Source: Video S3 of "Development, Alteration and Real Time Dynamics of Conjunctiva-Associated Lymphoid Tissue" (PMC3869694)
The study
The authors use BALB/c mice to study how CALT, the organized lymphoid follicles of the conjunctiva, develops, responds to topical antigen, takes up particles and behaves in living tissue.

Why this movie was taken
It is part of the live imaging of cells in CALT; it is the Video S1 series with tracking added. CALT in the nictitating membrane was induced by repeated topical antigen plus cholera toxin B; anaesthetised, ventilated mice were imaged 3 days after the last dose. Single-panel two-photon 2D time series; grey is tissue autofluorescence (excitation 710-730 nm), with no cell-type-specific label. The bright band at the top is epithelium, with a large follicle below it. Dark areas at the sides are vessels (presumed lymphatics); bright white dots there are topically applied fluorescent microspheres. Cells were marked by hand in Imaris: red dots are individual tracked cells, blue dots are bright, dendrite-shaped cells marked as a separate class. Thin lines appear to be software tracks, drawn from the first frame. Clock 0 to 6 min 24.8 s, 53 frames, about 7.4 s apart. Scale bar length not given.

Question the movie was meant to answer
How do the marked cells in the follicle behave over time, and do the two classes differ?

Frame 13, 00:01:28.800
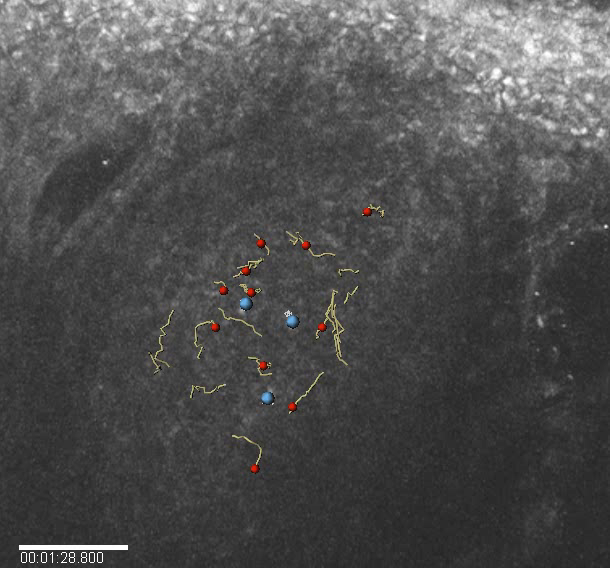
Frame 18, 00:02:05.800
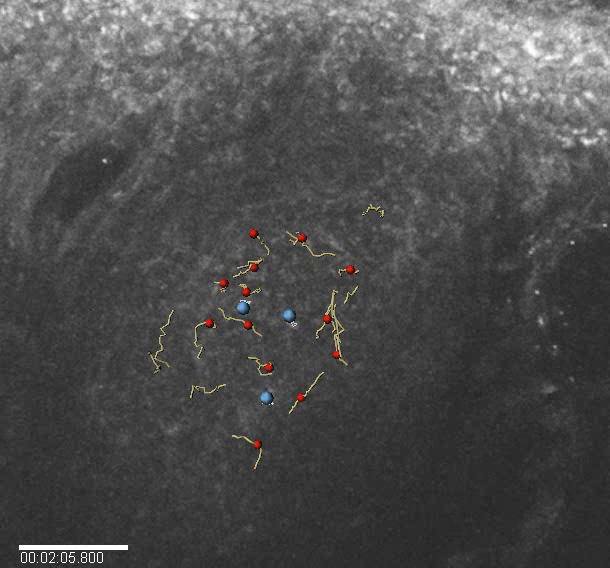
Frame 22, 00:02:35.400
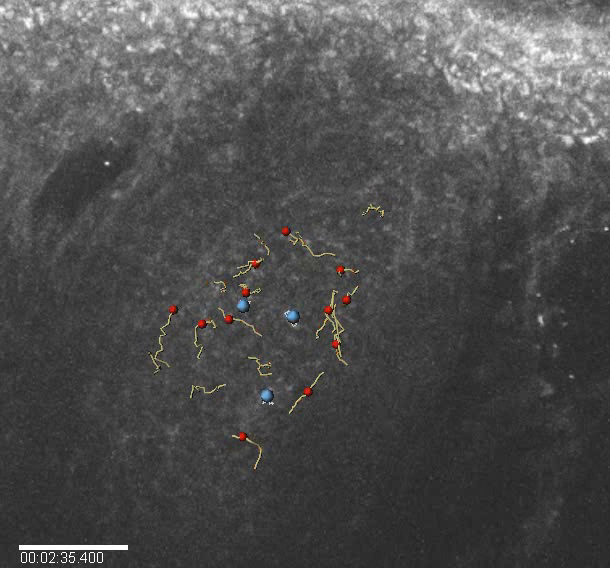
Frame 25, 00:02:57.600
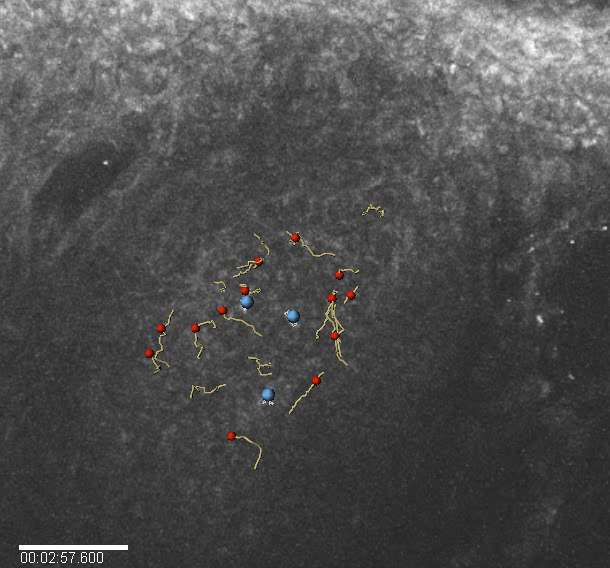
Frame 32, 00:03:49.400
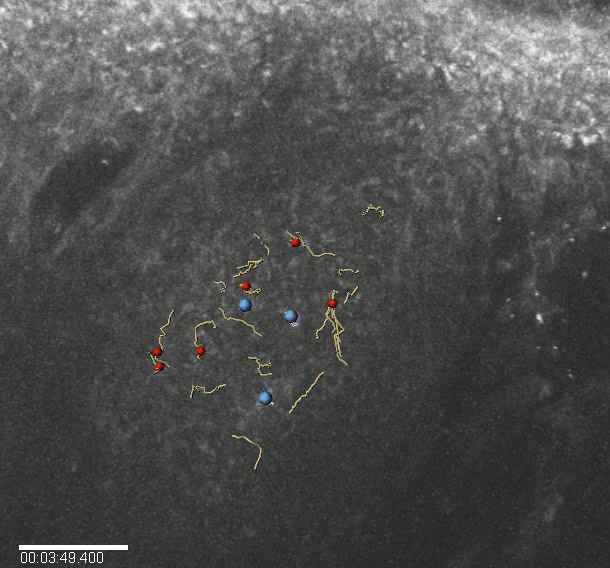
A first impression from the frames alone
Successive small cells use one narrow lane, all toward the epithelium. Seen: a cell marked from about frame 8 creeps along the upper part of this strip. Three others enter its lower end at nearly the same place, around frames 15, 35 and 47. All move toward the epithelium, spaced out in time, while the dendrite-shaped cells stay put and the vessel microspheres barely shift. Established: B cells in lymph-node follicles crawl along stromal networks. Inference: a shared stromal strand, a vessel-side border or a local attractant may make a preferred lane in an induced conjunctival follicle. No tracked cell runs the opposite way here, which a strand alone would not explain. Few cells, hand selection and an unseen scaffold limit this.

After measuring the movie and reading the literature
Four marked follicle cells share one path
In one mouse eye-lining lymphoid follicle, 4 of 24 hand-tracked cells moved one after another up the same narrow strip, but unmarked footage of the same minutes does not show that other cells there favour that direction more than elsewhere in the follicle.

The decisive test comes out against the lane. When the four marked cells are masked in unmarked footage, the strip's upward bias is no stronger than chance: 41 of 250 equally masked random strips match it, p 0.16. Unselected tracking in depth, which would settle the matter, cannot be done with these movies.

The marked cells themselves do what the first reader said. Of 24 tracks in this one recording, four climb the same strip toward the epithelium in turn, from frames 8, 15, 34 and 47, and none goes down it; 55 of their 58 steps are upward. The first joins from the side, and the last is first marked higher than the second began. Stage drift is too small to matter. Placing and turning the tracks at random never gave four overlapping, aligned tracks in 800 trials per null, but overlap without direction was less unusual, and no such test allows for a person choosing the cells.

The paper's Video S1 is the same field and minutes without spheres or lines. Kymographs show upward streaks in the strip and opposite ones 10 to 15 pixels to the right. With all cells included, the strip is more upward-biased than most random strips (6 of 250 as strong; p 0.027), and the bias fades within 10 pixels on either side. But part of that comes from the marked cells, and a parallel strip 30 pixels to the left scores higher. Two of the four tracks cannot be confirmed from image patches. Of 26 automatically detected blobs in the strip, four moved up and one down. The focus also changes during the recording.

The plainest reading is ordinary lymphocyte crawling, with a few easily followed cells sharing a direction. A real local channel of stroma or packed cells remains possible, at perhaps 30%. No scaffold, attractant or cell type was seen. A pull to the epithelium is unlikely: the tracks stop well short of it, and marked cells on the left go the other way. Rotation of the whole follicle, suggested by the marked tracks, is absent from unmarked flow.

The paper draws these tracks in Fig. 7C but reports only speeds; Fig. 6B and Fig. S1 do not bear on it. One-way migration along stromal tracks is established in mouse spleen (PMC7237890). What would be new is only the tissue, resting on four selected tracks in a single optical plane.

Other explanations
1. Real but brief directional channelling by stroma or cell packing (about 30%). For: aligned overlap; narrow bias that falls to about zero at +/-10 px and keeps its sign in both halves (0.11, 0.17). Against: not distinguishable from random strips once the marked cells are removed; no scaffold visible; single plane, so shared depth is unknown.
2. Focus drift across tilted structures, giving apparent slow sideways motion (about 15%). For: epithelium pattern correlation falls from 0.74 to 0.10; unselected motion is slow, mostly 1-5 px per 14 s. Against: bias confined to a narrow strip, with opposite streaks beside it; marked cells are faster.
3. Attractant or route to epithelium (about 5%). For: the paper reports follicle-epithelium exchange. Against: tracks end at y about 290-305 px, well below the epithelium; marked cells at the left side move down; mean upward displacement of all tracks is only 10 px.
4. Follicle-wide rotation. Marked tracks favour counter-clockwise (permutation p 0.003), but unmarked flow does not (counter-clockwise fraction 0.25, 0.50, 0.42). Rejected. Stage drift: rejected.

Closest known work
Nearest opened: PMC7237890 (passages): T cells in mouse spleen move one way along stroma-coated perivascular tracks needing CCR7. Same: many cells, one path, one direction. Differs: labelled cells, visible scaffold, 3D, spleen. Left as new here: only the tissue, and only four selected tracks in one movie.
PMC7376062 (passages): CXCL13+ follicular reticular cells proposed as guidance structures for B cells. Differs: lymph node, modelling and chemokine imaging; no serial tracks in the passages read.
PMC3794863 (passages): states that FRC and FDC networks are substrates for lymphocyte migration, citing Bajenoff 2006. Differs: lymph node.
PMC2692293 (Bajenoff 2006): tried, not available.
PMC9715433: seen in search only, hot spots for crossing at lymph-node venules.
No other live tracking in conjunctival lymphoid tissue surfaced.

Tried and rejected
Measurements against a special lane: masked strip against equally masked random strips, p 0.16; parallel strip 30 px left higher, 0.158 against 0.124; tracks B and C not recovered; non-directional overlap p 0.09 and 0.29; blob tracker 4 up, 1 down of 26, the down one in S1 frames 1-8, so 'no opposite traffic' holds for marked cells only.
Tests that failed or did not decide: window flow in the lane was up 3.1 against null SD 5.2, although four injected cells were detected; the left downward pair as kymograph control was inconsistent, -0.03 at 0 and +0.20 at +5 px; first registration used too narrow a scale range, then fixed.
Working control: three injected downward cells turn the lane score to -0.04.
Could not be run: unselected 3D tracking, stromal or lymphocyte labels, receptor blockade, replicate animals.

